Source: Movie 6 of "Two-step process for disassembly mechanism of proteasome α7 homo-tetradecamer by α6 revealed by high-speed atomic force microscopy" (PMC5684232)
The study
The authors use high-speed atomic force microscopy (HS-AFM, tapping mode, in buffer) to film single complexes of purified human proteasome α7 subunit, made in E. coli. α7 self-assembles into a double ring of 14 subunits: two stacked rings of seven. They also study how the α6 subunit interacts with it.

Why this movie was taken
It belongs to the part that examines the stacking of the two rings. Wild-type α7 is imaged apparently on bare mica, which holds the double ring less strongly than the chemically treated (APTES) mica used elsewhere; on bare mica most double rings lie on their side. The movie is described before α6 is added. There is no fluorescent label: colour shows height, from black (substrate) through orange to near white (highest). Single panel, acquired at 6.6 frames per second, played in real time; scale bar 10 nm. No clock is known. Opening frames carry title text over the image.

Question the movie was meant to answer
How do the two stacked α7 rings behave relative to each other over time on this surface?

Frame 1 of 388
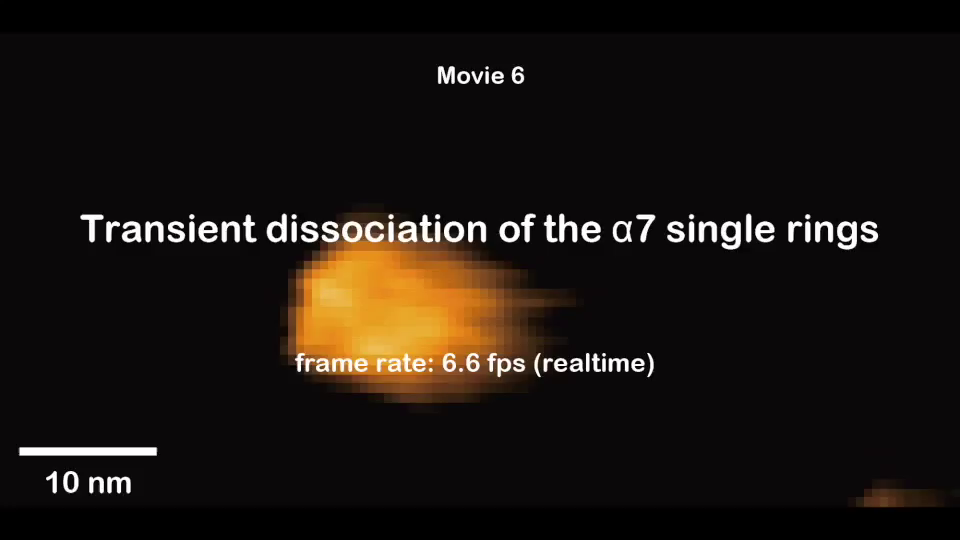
A single α7 homo-tetradecamer sits on mica in buffer: fourteen copies of one proteasome subunit, arranged as two stacked seven-membered rings. In the cell, α7 takes one place among seven different α subunits in each outer ring of the 20S proteasome, where the α rings control substrate entry and pack against the catalytic β rings. Without its partners, α7 closes a ring with itself, and two such rings stack. Both levels are held by non-covalent contacts, within each ring and between the rings, and nothing here consumes ATP, so any motion must come from thermal energy, perhaps helped by tip or surface forces. The experiment asks whether the ring-ring interface is permanent or can open and re-form, which probably bears on how α6 could gain access to it.

For now the complex is one continuous body, roughly 17 by 13 nm, slightly larger than expected for a double ring on its side, as tip broadening would produce. Height varies across it, with two or three higher patches, but no cleft reaches the substrate, so the rings are probably together, though I cannot assign each one. The ragged, lower flank may be a mobile edge or the tip tracking poorly; one frame cannot tell. No separation can be claimed yet.

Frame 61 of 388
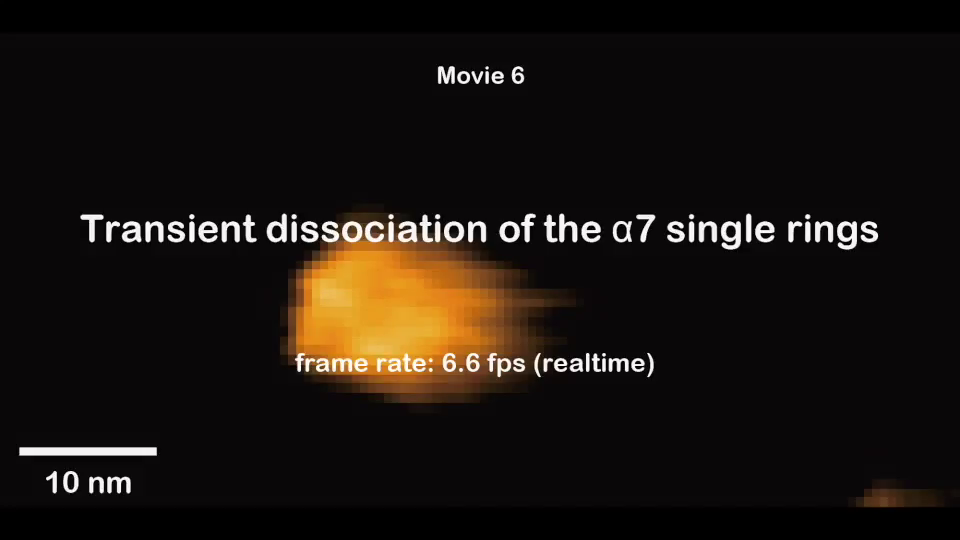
The α7 double ring tells us nothing new here, because this stretch appears to be one scan held still under the title. Every height patch, and even the ragged streaks on the low flank, repeats exactly. A live protein in buffer, rescanned 6.6 times a second, would differ at least slightly from scan to scan through thermal jitter and tip noise. The sameness therefore cannot count as evidence that the two rings stay firmly stacked, and the interval should not be added to any estimate of how long they remain together.

The ragged flank also stays unexplained: a mobile edge or poor tip tracking would change between real scans, and there are none to compare. The title names transient dissociation, but that is the authors' conclusion; the complex shown is still one continuous body with no gap between rings.

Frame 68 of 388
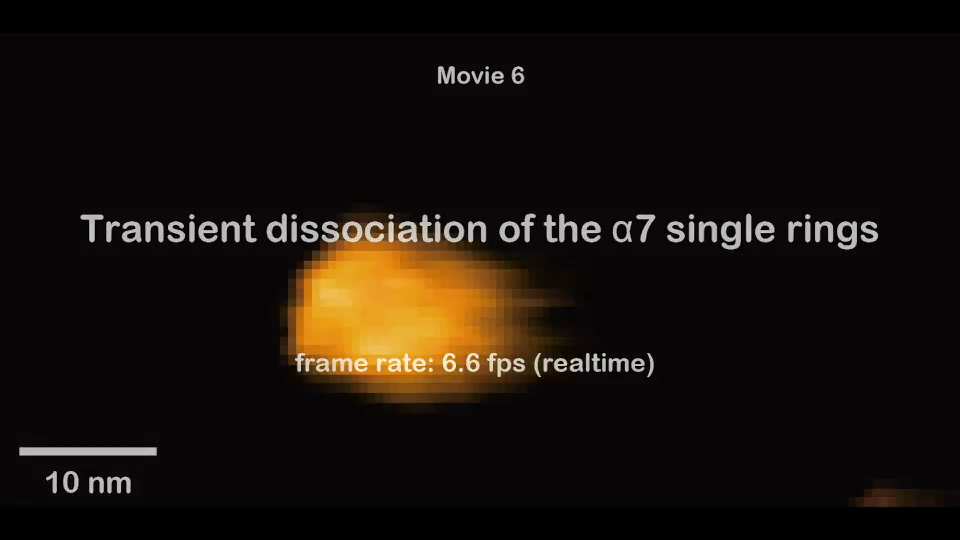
The α7 double ring shows no separation here, and its first apparent change is probably not motion. While the title fades, the low, ragged flank darkens smoothly, yet the high patches keep their positions and stay nearly as bright. A simple fade to black would dim the whole complex equally, so the held scan is probably being blended into another scan in which the main body occupies the same place but the flank is lower or absent.

If so, the ragged flank is not a fixed part of the complex. It could be a loosely held edge of a ring that moves between scans, or streaks left by poor tip tracking in that one scan. The gradual dimming cannot be read as a subunit or ring slowly retracting, and it gives no rate. The two rings remain one continuous body with no cleft down to the mica, so their separation still has to be shown in real successive scans.

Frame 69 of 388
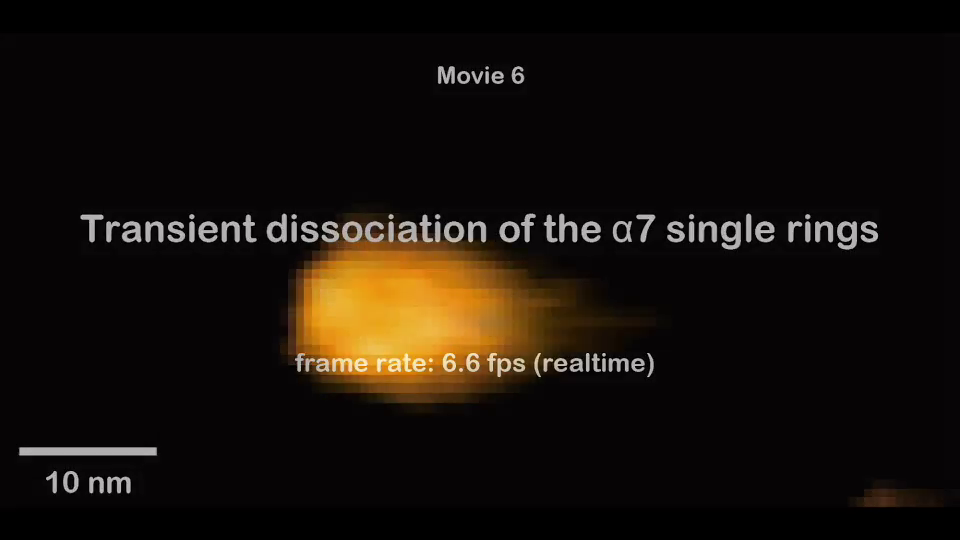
The α7 complex has probably shifted slightly on the mica, with its two rings still together as far as this scan can show. The high patches seem fixed, though with softer contrast, but the held first scan still lies faintly under the new one and supplies much of that stillness. Allowing for it, the new scan's body sits about 1 to 2 nm further toward its low flank. That flank, which had dimmed, reaches out again as thin streaks along different scan lines, one ending about 6 nm farther out than before. At least one further, different scan therefore contributes now.

Streaks only a line or two thick, on one side of the body, do not have the size of a seven-subunit ring. They could come from an edge of the distal ring flickering faster than the tip can scan it, or from the tip descending late behind a tall object. No cleft reaches the mica, so this is not dissociation.

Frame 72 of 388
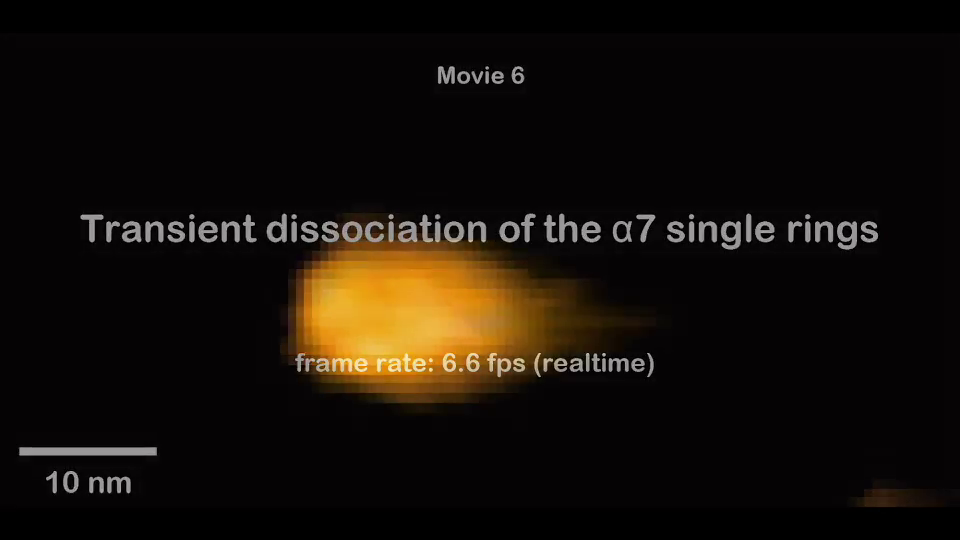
The α7 double ring shows no resolvable change here: the body, its high patches and the thin streaks on its low flank all keep their places, and no gap opens between the rings. The streaks lie on the same scan lines and reach the same distance throughout, whereas a flickering ring edge or a late-descending tip should draw them differently in each new scan. These frames therefore probably repeat one scan, with only slight brightness changes as the title fades, and they are not four independent looks at the protein.

That fits a movie stored at a faster rate than the 6.6 scans per second at which the molecule was sampled. The stillness is therefore not evidence of a firm ring-ring interface. Any loosening within a scan's roughly 0.15 s could appear only as line-by-line distortion, and the streaks alone cannot distinguish that from poor tip tracking.

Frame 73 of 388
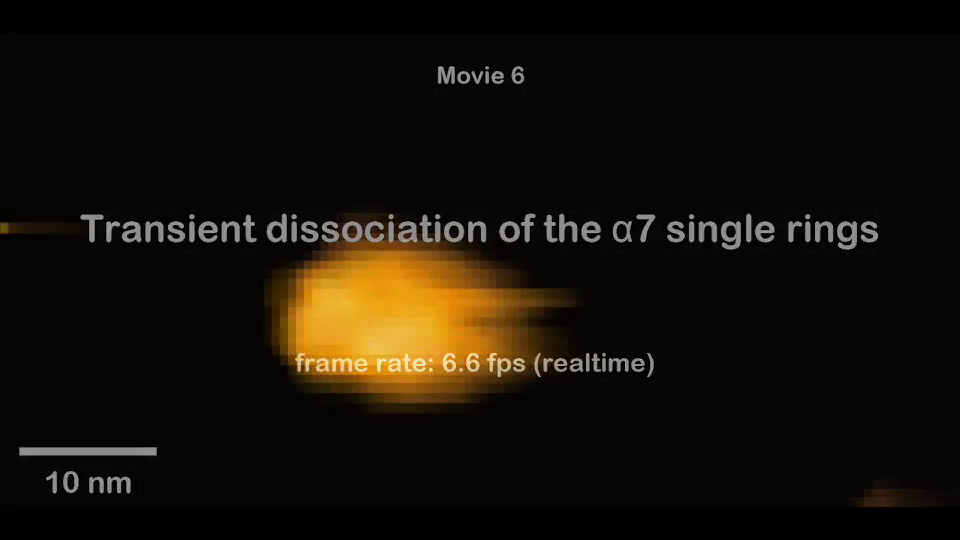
The α7 double ring slides or rocks back by about 2 nm between two scans, but its rings stay in contact. The margin opposite the streaked flank moves outward, and the high patches become two more distinct maxima. Drift of the whole field cannot be excluded: the small neighbouring object that seems to hold its place belongs to the fading first scan and is not present in the new one. The complex is probably moving on bare mica, driven by thermal motion and perhaps nudged by the tip; one step cannot distinguish this from subunits rearranging within a ring.

The long streak is replaced by a shorter one on different lines, ending about 5 nm closer to the body, with a low notch beside it. This abrupt change supports the view that the preceding frames repeated one scan. The notch spans only a few lines and does not cross the complex, so it could be a fluctuating ring edge or poor tip tracking, but it is not a cleft between rings.

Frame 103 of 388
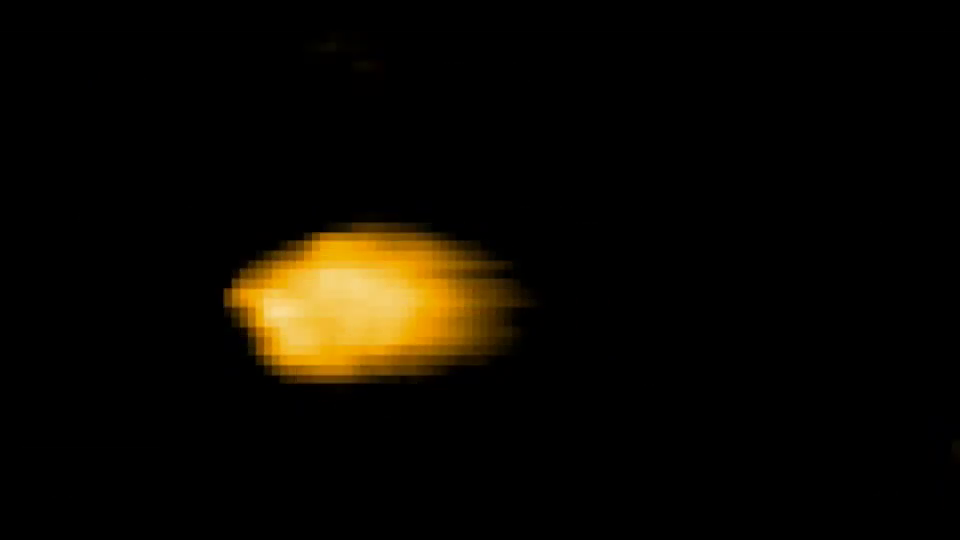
The α7 double ring is mobile on the mica but stays assembled. Over several evidently different scans, its end opposite the streaked flank becomes pointed and extends about 3 nm, while the width of the body stays near 11 nm once the fading first scan is allowed for. A high spot appears near that end and persists, so it is more than scan-to-scan flicker. The particle is probably rolling or tilting on its weak contacts with bare mica, although partial shearing of one ring against the other could look similar.

A shallow dip briefly separates this spot from the central high region, then largely fills in. It could mark the groove between rings, a gap between subunits or a tilted pore, but it never approaches substrate level, so it is not dissociation. The overall brightening coincides with the title clearing and does not show the protein rising.

Streaks redraw on different lines yet always on the same flank, which now favours poor tip tracking over a mobile ring edge.

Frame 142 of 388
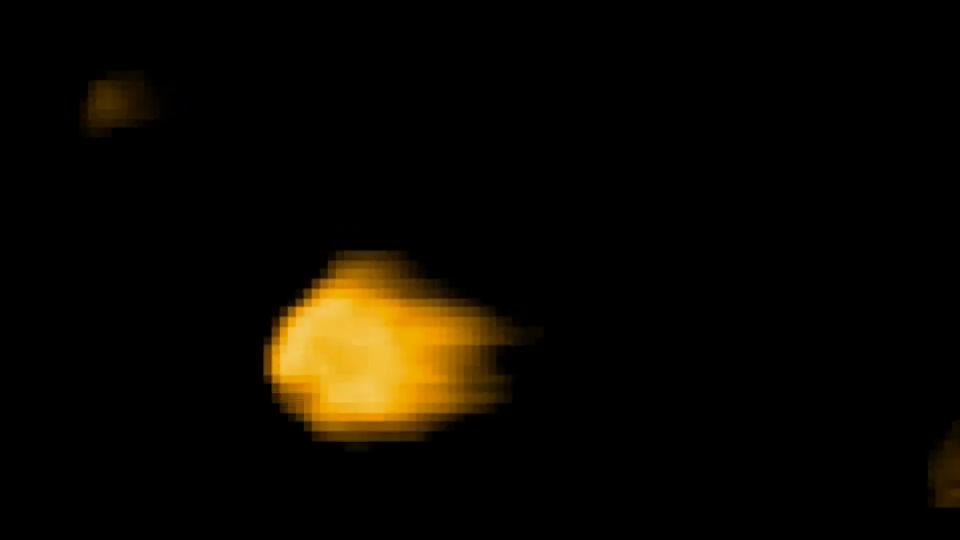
The α7 double ring keeps rolling on the mica, still joined but showing different sides in turn. Early on, its height organises into two roughly parallel ridges about 5 to 6 nm apart, one higher than the other. This spacing suits two thin rings seen edge-on, so the shallow dip noted earlier was probably the groove between them. In one scan a single tall line lies about 1.5 nm beyond the body, across bare mica: either a jump lasting a few milliseconds or a tip glitch. The groove then looks clearer, with a notch at the streaked end and a small projection at the other, but the notch narrows again and the floor stays well above substrate. This may be slight splaying of the interface, though it is not dissociation.

By the end, the complex has shifted about 3 nm and become rounder, with a raised rim around a shallow centre. A neighbour does not move with it, arguing against drift. The pair has probably tipped to present one ring's face and pore; loss of a ring would need calibrated height to exclude. A faint low particle appears nearby, with no visible link to the complex.

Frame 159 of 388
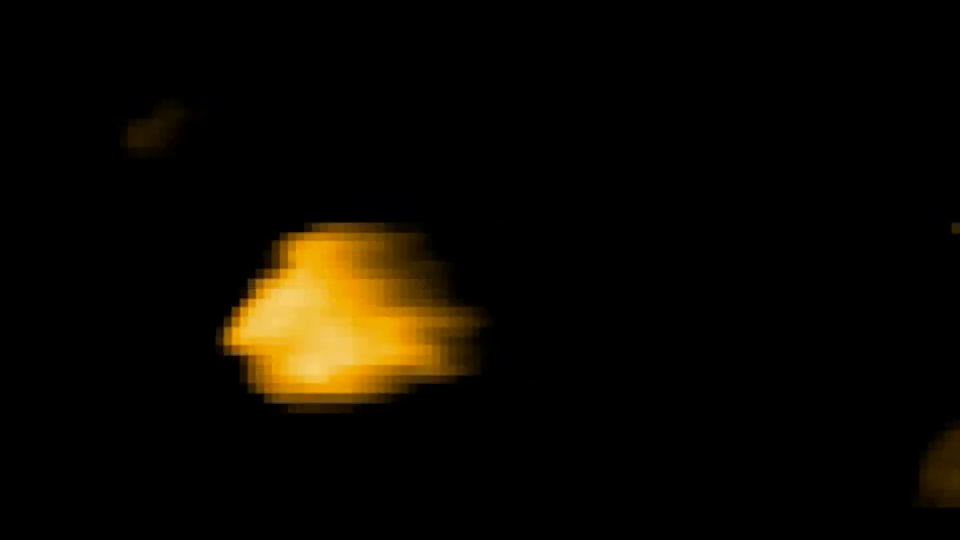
The two α7 rings remain joined while the complex keeps rocking on its weak contacts with mica. The closed rim and shallow centre do not last: the height reorganises into two high patches roughly 5 to 6 nm apart with a shallow dip between them, and at the end these merge into an oblique band. That spacing again suits two rings on edge, so my earlier reading that the pair had tipped to show a pore now looks weak.

The end opposite the streaks becomes pointed, rounds off, then sharpens again beside a notch, while a shoulder fills out on one side. This back-and-forth suggests thermal tilting, or slight shear at the ring-ring interface, rather than steady opening. The complex also ends about 3 to 4 nm away from where it began, much further than its larger neighbour moves, so drift explains only part of the shift. The faint low particle changes shape and place, probably as loosely held material of unknown identity. No gap between the rings reaches the mica.

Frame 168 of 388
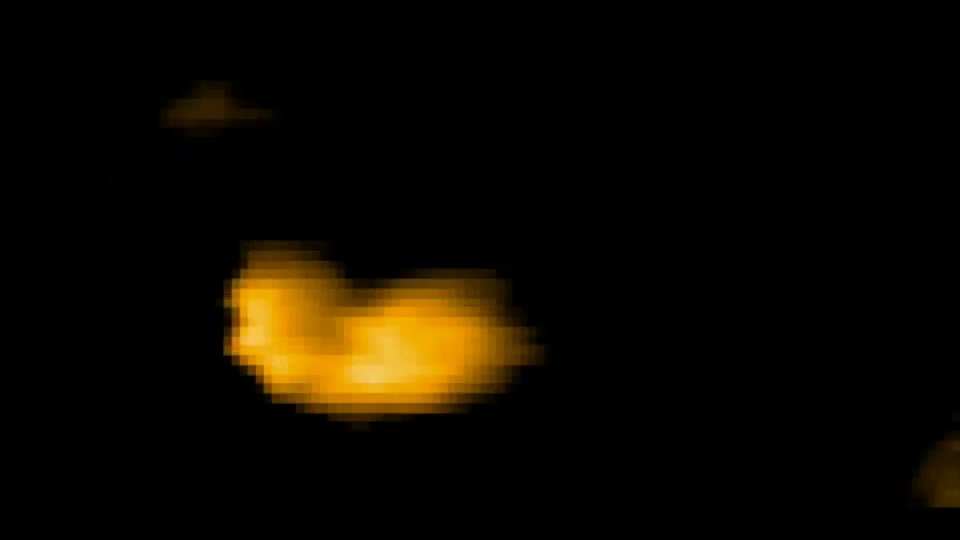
The α7 double ring now opens like a hinge, the first clear loosening of its ring-ring interface. The single high band splits into two ridges with a groove between them. The ridges then swing apart into a V whose mouth falls to near substrate level while its base stays joined. Their high points move from about 5 nm apart to roughly 8 to 9 nm, and the complex lengthens to about 20 nm; rolling a rigid pair would not easily explain both. The notch spans many scan lines and deepens from one view to the next, so poor tip tracking is unlikely.

Each arm is probably one seven-subunit ring, with contacts broken on one side and kept on the other. The broader arm may be tipping toward the mica. A single ring cracked into a C is less likely at this size. Thermal motion probably drives the opening, perhaps with tip force. This is partial dissociation; earlier shape fluctuations may have included small versions of it.

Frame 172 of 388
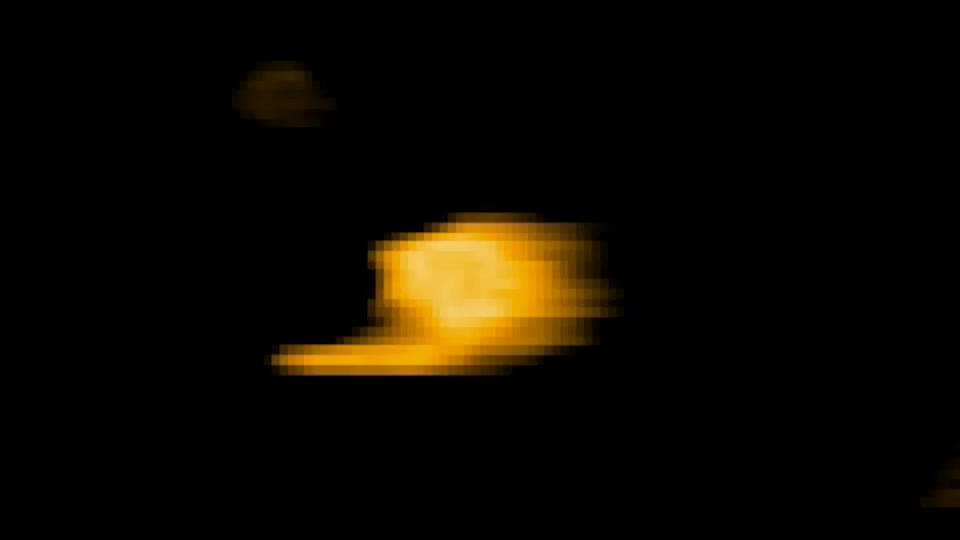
The opened α7 rings probably swing back together, so the first hinge-like opening looks brief and reversible. The V is gone: its arms are replaced by one compact, taller body, about 16 nm long without the side streak, compared with about 20 nm before. No free ring appears nearby and the body has gained height, which argues against one ring having simply left. Still, no groove distinguishes two re-stacked rings, so one tipped over the other remains possible.

The complex has also moved several nanometres, well beyond the small shift of the larger neighbour. The long, thin projection at its margin is only a few scan lines thick, yet almost as long as the body. It is probably a slice of the whole complex caught displaced by about 6 nm, rather than a protein arm. If so, the complex jumped within one scan, consistent with weak mica contacts, perhaps helped by tip force.

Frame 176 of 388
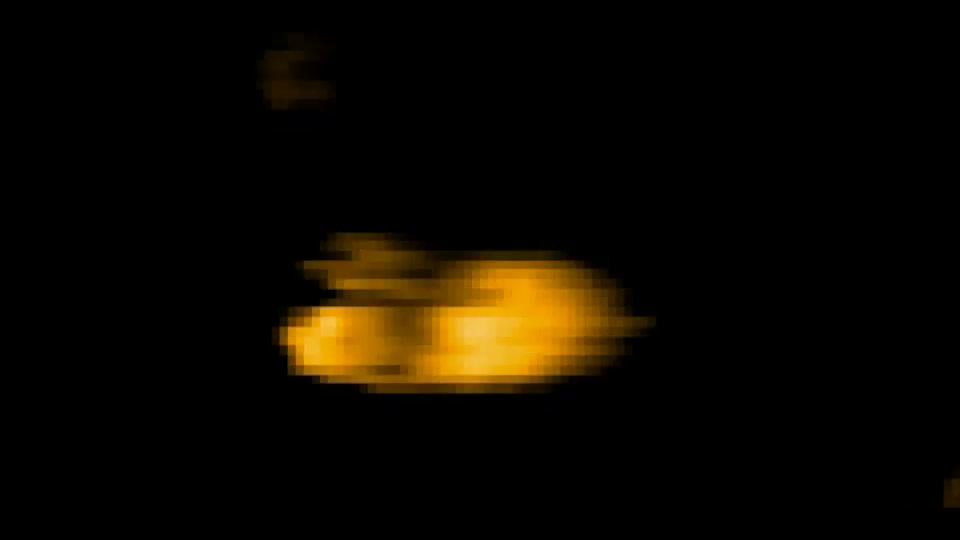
The α7 rings open again, wider than in the earlier hinge, so the compact state was only a brief return. The body splits into a tall, broad part and a smaller high end, their peaks about 11 nm apart compared with 8 to 9 nm before, and the complex lengthens to about 24 nm. Probably one seven-subunit ring has swung out while the other keeps its hold on the mica. The floor between them stays above substrate and material bridges one side, so complete separation is not shown; a tilted ring showing its pore remains possible.

The swung-out part is low and ragged over several scan lines and tall over the others, with an abrupt change along one line. It was probably moving while scanned, but the scan direction is unknown, so it may have been settling or breaking loose. The previous thin projection reached almost this same place, so it now looks more like one ring caught swinging, outward or inward, than the whole complex jumping, as I suggested.

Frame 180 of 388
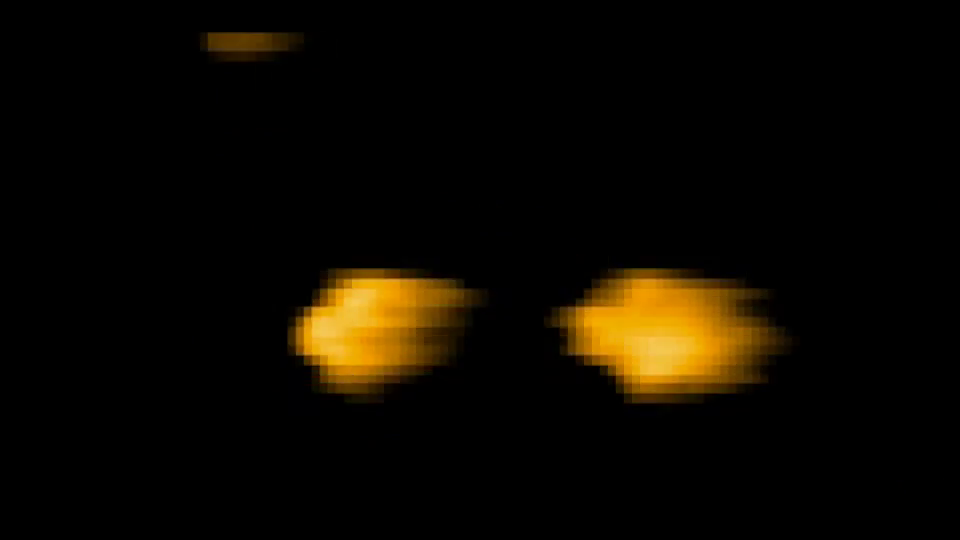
The two α7 rings have now come apart: this is the first full break of the ring-ring interface. Two bodies of similar height stand about 22 nm apart, centre to centre, where the parts' peaks were about 11 nm apart before, and a strip of bare mica at least 4 nm wide runs between them on every scan line. They probably are the two seven-subunit rings, because the large body is gone and the two smaller ones together carry about as much height, summed over their areas, as it did. A second complex landing alongside is therefore unlikely, though subunits cannot be counted here. Neither body shows a pore, so the rings may be tilted or on edge.

My earlier note had the roles wrong: the part that had swung out keeps its place, while the broader part moves roughly 12 to 13 nm away. Drift would carry both together. The move falls between two successive scans, about 0.15 s, with no intermediate seen. Each ring stays compact, suggesting that contacts within rings outlast those between them. Thermal motion probably drives the break, perhaps with tip force.

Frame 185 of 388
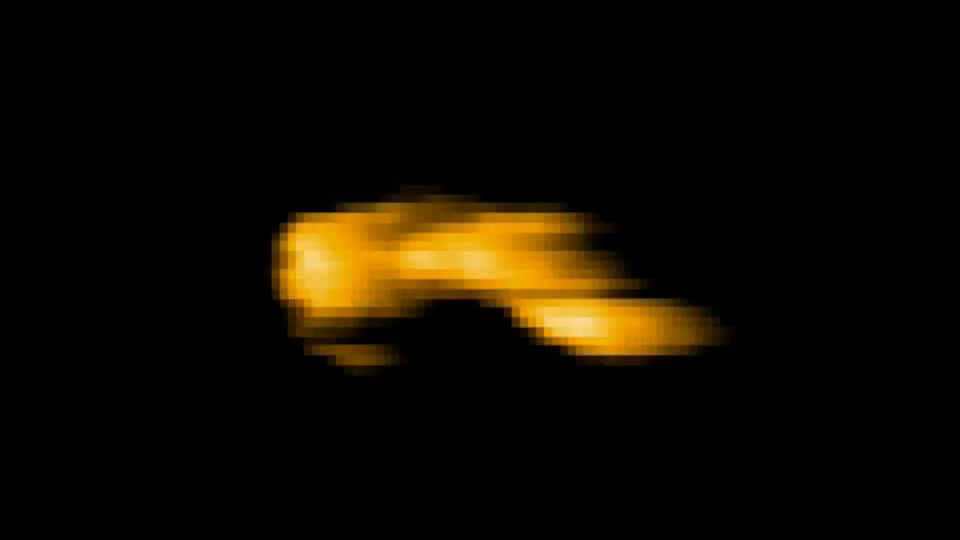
One α7 ring has probably moved back against its partner, so the full break can reverse quickly, but the contact is not yet stable. On the first set of scan lines, the returning ring's broad high part lies about 8 to 12 nm from its partner's peak, down from more than 20 nm, and material well above mica bridges them. That is close to the spacing of the earlier open states, so the rings touch or nearly touch but are not neatly re-stacked.

The returning ring then appears cut across one scan line, its remainder displaced about 7 nm outward with bare mica beside it. The two slices together are about as tall as one ring, so this is more likely one ring jumping mid-scan than a third particle. Whether it was arriving or leaving depends on the scan direction, which is unknown.

The other ring stays within about 1 nm along the scan lines but shifts about 5 nm across them. With the larger neighbour already out of view and the faint particle gone too, I cannot tell drift from sliding. Full separation was seen in only one scan, so it probably lasted no more than about 0.3 s.

